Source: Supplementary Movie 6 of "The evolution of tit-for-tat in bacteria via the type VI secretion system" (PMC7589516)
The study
The authors combine agent-based models, game theory and live imaging to study how bacteria use the type VI secretion system (T6SS), a contact-dependent weapon in which a contracting sheath drives a toxin-tipped needle into a neighbouring cell.

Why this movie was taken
It is an overview of two species, both with a working T6SS, grown together. Pseudomonas aeruginosa PAO1 carries the sheath subunit TssB tagged with mNeonGreen (green); Vibrio cholerae 2740-80 carries the sheath subunit VipA tagged with mCherry2 (magenta). The tags label sheath protein, both diffuse and assembled. They were mixed 1:5 (P. aeruginosa to V. cholerae), spotted on a 1% agarose pad under a coverslip, kept 30 min at 30 °C, then imaged at 30 °C. Each frame merges phase contrast, GFP and mCherry channels. Two separate fields play one after the other, labelled 1 and 2, each with its own printed clock from 0 to 300 s, one frame every 2 s. Field 39 x 26 µm; scale bar 5 µm.

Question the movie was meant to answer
What T6SS sheath activity, if any, does each species show when the two are grown together, and where?

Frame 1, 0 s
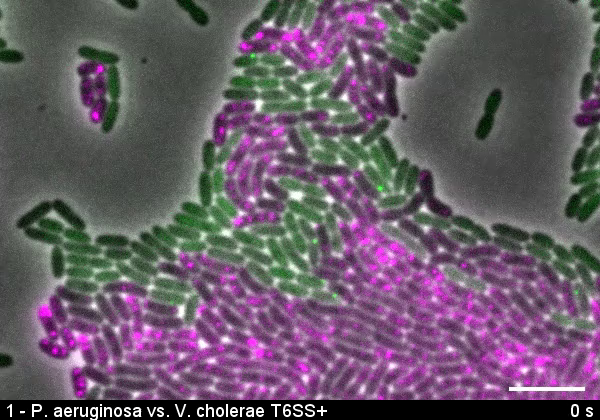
Two rod-shaped species are packed flank to flank, each able to stab its neighbours. In both, a baseplate anchored in the envelope nucleates a sheath around a toxin-tipped tube. The sheath extends across the cell, contracts within milliseconds to drive the tube outward, and is then dismantled by ClpV so its subunits can be reused. Diffuse TssB or VipA therefore reports the unassembled pool, and a bright focus or streak reports concentrated sheath protein.

From other work, V. cholerae 2740-80 fires constitutively and without aiming, and its kin are protected by immunity proteins. P. aeruginosa usually holds its H1-T6SS in reserve until envelope damage, sensed by TagQRST and relayed by the kinase PpkA, triggers assembly near the hit; the phosphatase PppA opposes this and lets the machine be dismantled and moved (PMC11881912, PMC6657622). The movie can test whether that contrast holds in a mixture.

Already at 0 s, after 30 min together, many V. cholerae contain VipA foci, including cells deep among their own kin, so contact with the other species seems unnecessary. Most P. aeruginosa show only diffuse TssB, and the isolated cells have no clear foci. Their few sharp TssB foci lie mostly at or near borders with V. cholerae, as retaliation would predict. One frame cannot separate extended sheaths from contracted ones or, for the brightest VipA spots, from aggregates; turnover over the coming seconds should help. Most cells of both species still look intact.

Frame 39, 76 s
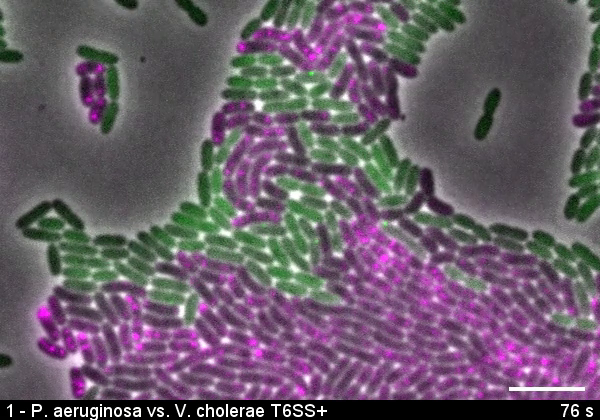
*P. aeruginosa* is building and dismantling sheaths in a few cells at a time, nearly all at or close to *V. cholerae* contacts. Several TssB foci present at 0 s are gone by 76 s, while new ones stand at the upper border and beside the dense *V. cholerae* mass. Lifetimes differ: one focus persists for about 70 s before disappearing, whereas another fades by about 30 s and returns at the same border site by 48 s. That return suggests repeated assembly at one spot, as retaliation to local hits would produce, though a focus drifting out of focus could look similar. Isolated *P. aeruginosa* stay diffuse.

*V. cholerae* keeps VipA foci throughout its patches. Roughly a quarter of them fade by 76 s, a few more appear, and the rest hold their places, consistent with ongoing unaimed assembly and recycling; contraction itself takes milliseconds and is not resolved here. The largest barely move or turn over, so they are probably stalled sheaths or sheath aggregates. The tag alone does not make them, because in the companion movie VipA stays diffuse in *V. cholerae* lacking Hcp. VipA dimming is probably bleaching, since it also occurs in those cells. No cell clearly rounds up or lyses, so any hits have not visibly killed yet.

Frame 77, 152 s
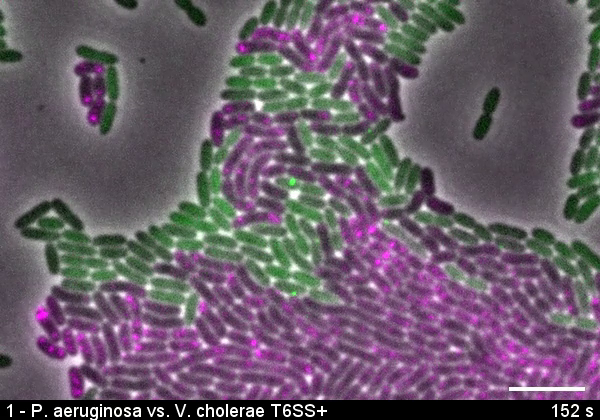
*P. aeruginosa* keeps assembling sheaths in only a few cells, and the activity moves among cells that touch *V. cholerae*. At the tip of the *P. aeruginosa* wedge pressing into the *V. cholerae* mass, one cell shows a TssB focus by 88 s that is gone by 114 s. Its neighbour lights up by 102 s, loses its focus by 126 s and regains it at the same border site by 140 s. This second on-off-on sequence strengthens the case for repeated assembly where a cell was probably hit, although focus drift remains possible. By 152 s the brightest TssB focus stands in another cell, against a *V. cholerae* patch.

Contact alone does not seem sufficient: many *P. aeruginosa* touching *V. cholerae* stay diffuse, including those in the small mixed cluster. That fits a need for actual damage, though no hit is resolved here.

*V. cholerae* retains scattered VipA foci, the largest nearly fixed, while its overall signal dims further. No cell visibly lyses.

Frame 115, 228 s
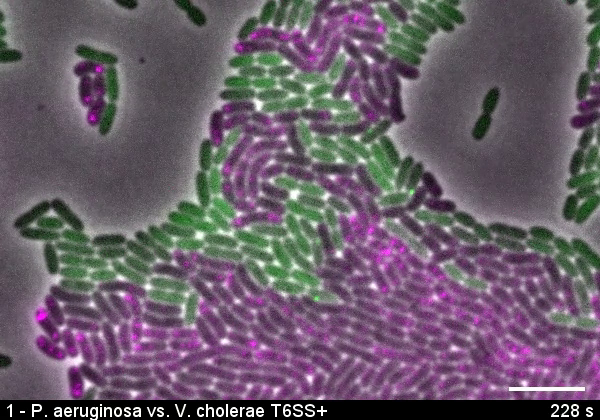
*P. aeruginosa* keeps passing sheath assembly from cell to cell along its borders with *V. cholerae*. The bright TssB focus seen at 152 s weakens from about 176 s and is nearly gone by 200 s, probably because its sheath had contracted and ClpV recycled the subunits. Meanwhile the cell at the colony's outer edge, at the end of a *P. aeruginosa* block, builds a sharp focus on the flank facing *V. cholerae* from about 166 s and loses it by about 202 s, one complete cycle. By 202 s other border cells carry foci, and from about 206 s one stands where another *P. aeruginosa* cell meets *V. cholerae* at the outer edge.

The wedge-tip cell, active around 88 s, shows TssB again by 202 s. That focus fades where it stands by about 220 s, as a second appears about 1 µm away, nearer its neighbour, with nothing in between. This favours a second assembly at a new site over movement of one sheath. The cell looks pale in phase contrast, but so do *P. aeruginosa* surrounded by T6SS-null *V. cholerae* in the companion movie, so pallor alone need not mean damage.

Most *P. aeruginosa*, including isolated cells, stay diffuse. *V. cholerae* keeps its near-fixed large VipA foci and scattered weaker ones, and no cell clearly lyses.

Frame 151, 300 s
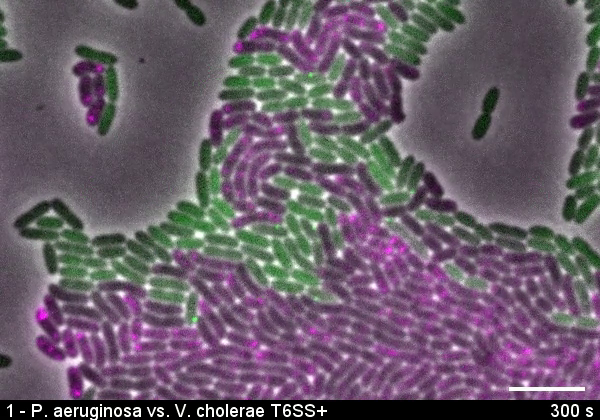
*P. aeruginosa* ends this field as it began, with a few border cells assembling sheaths while most hold TssB diffuse. The wedge-tip focus fades by about 256 s, consistent with contraction and recycling. The one at the colony's outer edge behaves differently: it dims after 250 s but stays at its contact with *V. cholerae* to about 300 s, so it is re-forming in place or a slowly cleared sheath. Activity also appears in a cell at the end of a small *P. aeruginosa* group embedded in *V. cholerae*. Its TssB focus is faint at 240 s, bright by 248 s, falls to about half by 270-280 s without vanishing, and brightens again at the same end by 288 s. That fits successive assemblies at one spot, as a single local injury can provoke in *P. aeruginosa* (PMC11881912), though focus drift remains possible. Another focus, beside a *V. cholerae* cell intruding into the wedge, peaks near 256-264 s and then fades.

*V. cholerae* keeps its scattered VipA foci, the largest still almost fixed. A few *P. aeruginosa* cells among *V. cholerae* are pale in phase contrast with weak TssB, but embedded cells look just as pale beside T6SS-null *V. cholerae*, so this is not evidence of earlier damage. None clearly lyses over the 300 s. Either hits rarely kill this fast or most cells survive them.

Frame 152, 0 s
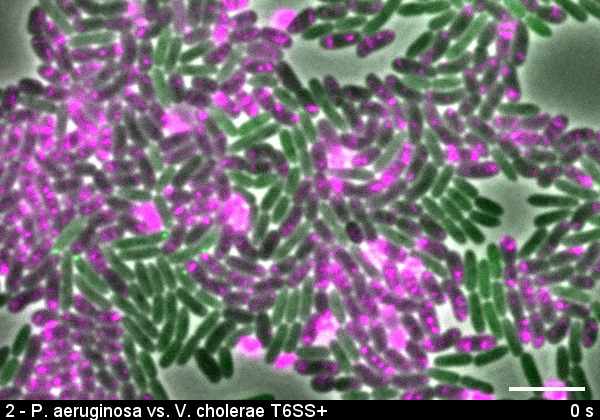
This is a second field with its clock restarted, so differences from the first field are not changes in the same cells. Here the species are interleaved more finely, giving *P. aeruginosa* more contact with *V. cholerae*, yet its sheath activity is again sparse and local. About five cells hold sharp TssB foci, mostly at or near their poles and all close to *V. cholerae*, while *P. aeruginosa* packed flank to flank among kin just below stay diffuse. That repeats the pattern expected of retaliation. *V. cholerae* carries VipA foci in most cells, often several each, as unaimed constitutive assembly predicts.

New here are swollen, shapeless bodies filled with intense VipA signal and lacking rod outlines. They are probably *V. cholerae* that lost wall integrity, plausibly from *P. aeruginosa* toxins; one lies beside a TssB focus. Their collapse was not seen, however, and out-of-focus cells or death from other causes remain possible. If they are casualties, killing occurred before imaging, which the first field did not reveal.

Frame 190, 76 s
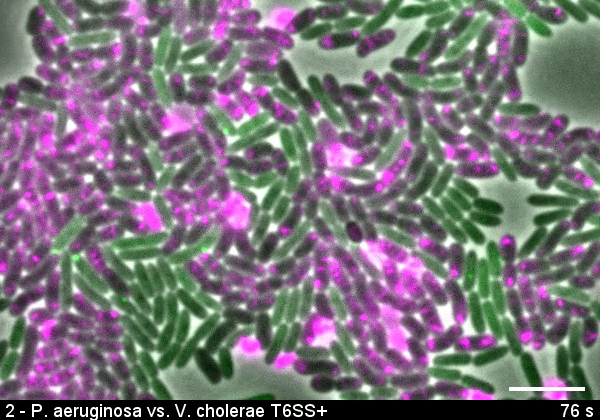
*P. aeruginosa* again assembles sheaths briefly and locally, where its cells meet *V. cholerae*. The clearest cycle is in a cell at the end of a side-by-side stack. Its TssB is diffuse at 0 s, a faint focus is visible by 12 s on the flank facing a *V. cholerae* cell, reaches full brightness by about 22 s, holds to about 48 s, then fades almost completely by 76 s. That fits assembly after a local hit, then firing and recycling by ClpV, though contraction itself is not resolved. By 76 s a kin cell in the stack has a weaker focus. Elsewhere, two of the initial foci are gone by about 24 s, two persist throughout, and a fifth dims between 16 and 50 s and then rebuilds at the same border, while new ones appear in other border cells from about 26 to 50 s. Most kin-packed cells remain diffuse.

*V. cholerae* keeps VipA foci throughout its patches, with some smaller ones changing while overall signal dims, probably partly by bleaching. The swollen bodies hardly change, so whatever damaged them probably preceded imaging. The *V. cholerae* cell facing the clearest TssB focus stays intact, so any retaliation there has not visibly killed it.

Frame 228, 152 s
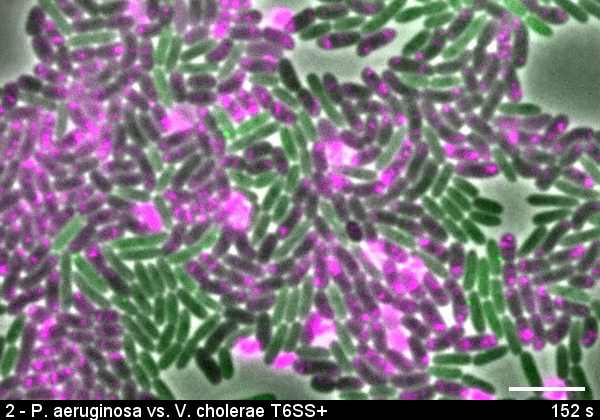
*P. aeruginosa* keeps starting new sheaths at its *V. cholerae* borders, with different lifetimes. In the side-by-side stack, an outer cell regains a bright TssB focus by about 98 s on its side facing *V. cholerae*, at the site that cycled earlier. It holds the focus to 140 s and is weaker by 152 s. Repeated hits could explain this, but so could one hit, since in *P. aeruginosa* a single local injury can set off several successive assemblies (PMC11881912). At the opposite side of the stack, a kin cell facing other *V. cholerae* lights up from about 114 s. Two cells, each beside a swollen body, carry foci for about 45-50 s, at 82-128 s and 90-140 s, consistent with assembly, firing and recycling. In another border cell, the long-lived flank focus has weakened but is still there when a second focus appears abruptly about 1.3 µm away at the pole at 148 s. Both coexist at 152 s, so this is a second assembly rather than displacement of the first.

Two other foci barely move throughout, so they are either re-forming in place or stalled sheaths. Most kin-packed cells remain diffuse.

*V. cholerae* retains widespread VipA foci, some of the smaller ones still changing. The swollen bodies look unchanged, and no new lysis is evident.

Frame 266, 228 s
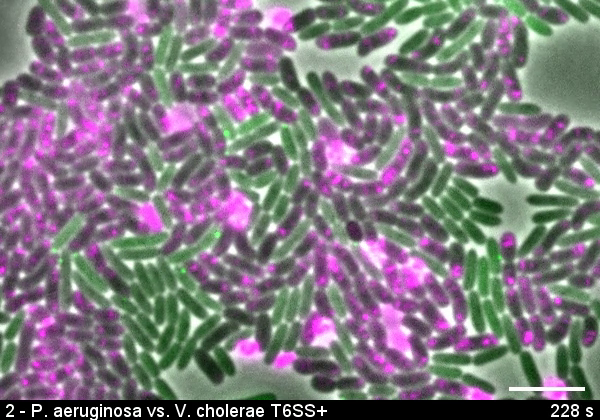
*P. aeruginosa* keeps redeploying its T6SS along *V. cholerae* borders. At the edge of a kin-packed group, a cell next to *V. cholerae* gains a sharp TssB focus from about 156-160 s, at a border site that also held one at 0 s, and still shows it at 228 s, while a border focus about 4 µm away dims nearly to background. In the side-by-side stack, a cell touching *V. cholerae* brightens at its existing focus by about 184 s, then dims by 228 s, and a kin neighbour shows a second focus for roughly 35 s, at 186-222 s. Another border cell lights up at its pole from 170 s. One polar focus elsewhere brightens again around 205-228 s at a site used before, and another stays bright. Successive assemblies at one place would explain the recurrences, whether from new hits or from continued response to one, though long-lived sheaths shifting in focus could too.

One *V. cholerae* cell beside the stack carries a VipA band across its width for most of this interval. It is probably an extended sheath not yet fired, or a stalled one, and could threaten the adjoining *P. aeruginosa*, but no hit is resolved. Kin-packed *P. aeruginosa* mostly stay diffuse, the swollen bodies are unchanged, and no cell clearly lyses.

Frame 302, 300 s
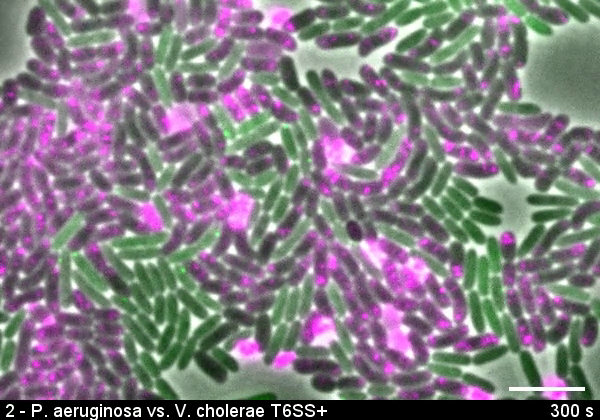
*P. aeruginosa* closes this field still moving sheath assembly among its border sites. One polar TssB focus near a swollen body stays bright to about 256 s, then fades. As it does, the same cell raises a third site nearer its other end, on the flank facing *V. cholerae*: it appears by 248 s, peaks at 264 s and is lost by about 284 s, consistent with firing and ClpV recycling. Another recurrent polar focus weakens but stays put, so re-formation or a stalled sheath both remain possible. The side-by-side stack's focus is gone by 300 s. A cell beside *V. cholerae* gains a flank focus from about 270 s, and its neighbour shows a polar one at 300 s. Most kin-packed cells stay diffuse.

*V. cholerae* gives its clearest view of sheaths here. The full-width VipA band beside the stack becomes a shorter, brighter patch between 232 and 234 s, as contraction would produce, though the victim is not seen. In another cell, a VipA spot becomes a narrow line spanning the cell at 270-276 s and still holds it at 300 s, probably an extended sheath waiting to fire. The swollen bodies are unchanged and no cell clearly lyses.

Both fields thus support widespread *V. cholerae* activity and sparse, border-localised *P. aeruginosa* retaliation. The triggering hits themselves remain unseen, and five minutes shows no definite kill.

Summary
Both species carry a contractile T6SS: a sheath assembles around a toxin-tipped tube, fires in milliseconds, and is then recycled by ClpV. Most firings are too fast to resolve, so assembly and loss are inferred from foci.

In field 1, *V. cholerae* held VipA foci throughout its patches from 0 to 300 s, even deep among kin. *P. aeruginosa* kept TssB mostly diffuse, with foci in a few cells touching *V. cholerae*. Activity passed between these cells. At the wedge tip it appeared by 88 s, arose in the neighbour by 102 s and returned at 202 s, then switched to a site about 1 µm away by 224 s. An embedded cell's TssB was bright at 248 s, about half as bright at 270-280 s and bright again at 288 s.

In field 2, with the species more finely interleaved, the pattern held. One stack cell's focus was visible by 12 s, full from about 22 to 48 s and almost gone by 76 s, and it returned at the same site by 98 s and 184 s; new border foci still appeared at 248-300 s. One *V. cholerae* VipA band shortened and brightened between 232 and 234 s, as contraction would produce. Swollen VipA-filled bodies were present from 0 s and hardly changed. No cell clearly lysed in either field.

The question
Both species show sheath activity. *V. cholerae* has VipA foci in many cells, at borders and among kin alike, and some of the smaller ones change over time. *P. aeruginosa* forms transient TssB foci in few cells; the clear ones lie within about 1 µm of *V. cholerae*, whereas only 54% (field 1) and 70% (field 2) of the *P. aeruginosa* area does. Isolated and most kin-packed cells stay diffuse.

The movie answers clearly where and how widely each species assembles sheaths: 0 and 152 s in field 1 and 0, 152 and 300 s in field 2 show it. It answers the dynamics only partly, because contraction is rarely visible and large, near-fixed VipA foci may be stalled sheaths or aggregates. This movie alone has no T6SS-negative control, but the companion movie with *V. cholerae* lacking Hcp supplies one: VipA there is almost entirely diffuse and *P. aeruginosa* shows no comparable bright TssB foci. Contact is therefore not enough, and retaliation against T6SS attack is well supported, although no individual triggering hit is seen.

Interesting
First, some *P. aeruginosa* sites switch on, off and on again, while many neighbours touching *V. cholerae* stay silent, and some cells open a second site about 1 µm from the first. Repeated hits could explain this, but one hit may suffice: a single local indentation of *P. aeruginosa* triggers a first assembly within about 13 s, then one to seven more (PMC11881912). The recurrence is moderately secure, since focus drift could mimic it. Z-stacks with tagged TagQ or TssJ-TssL-TssM components, and a single timed injury, would separate the two.

Second, swollen VipA-filled bodies lie among the cells in field 2. They may be *V. cholerae* damaged by *P. aeruginosa* toxins before imaging. Their absence from both T6SS-negative control fields fits, but none was seen forming and two fields are few, so I am unsure. Imaging from first contact with a permeability dye, using T6SS-null *P. aeruginosa* and *V. cholerae* alone, would tell.

Third, some *P. aeruginosa* surrounded by *V. cholerae* are pale in phase contrast with weak TssB, yet one reassembled TssB at 202 s in field 1. Pallor is not a sign of attack, because embedded cells look equally pale in the T6SS-negative control; the optics of crowding probably cause it. That no struck-looking cell lysed agrees with the known protection of *P. aeruginosa* against *V. cholerae* 2740-80 toxins (PMC12663445). Propidium iodide and tracking of later division would show whether any are hurt.

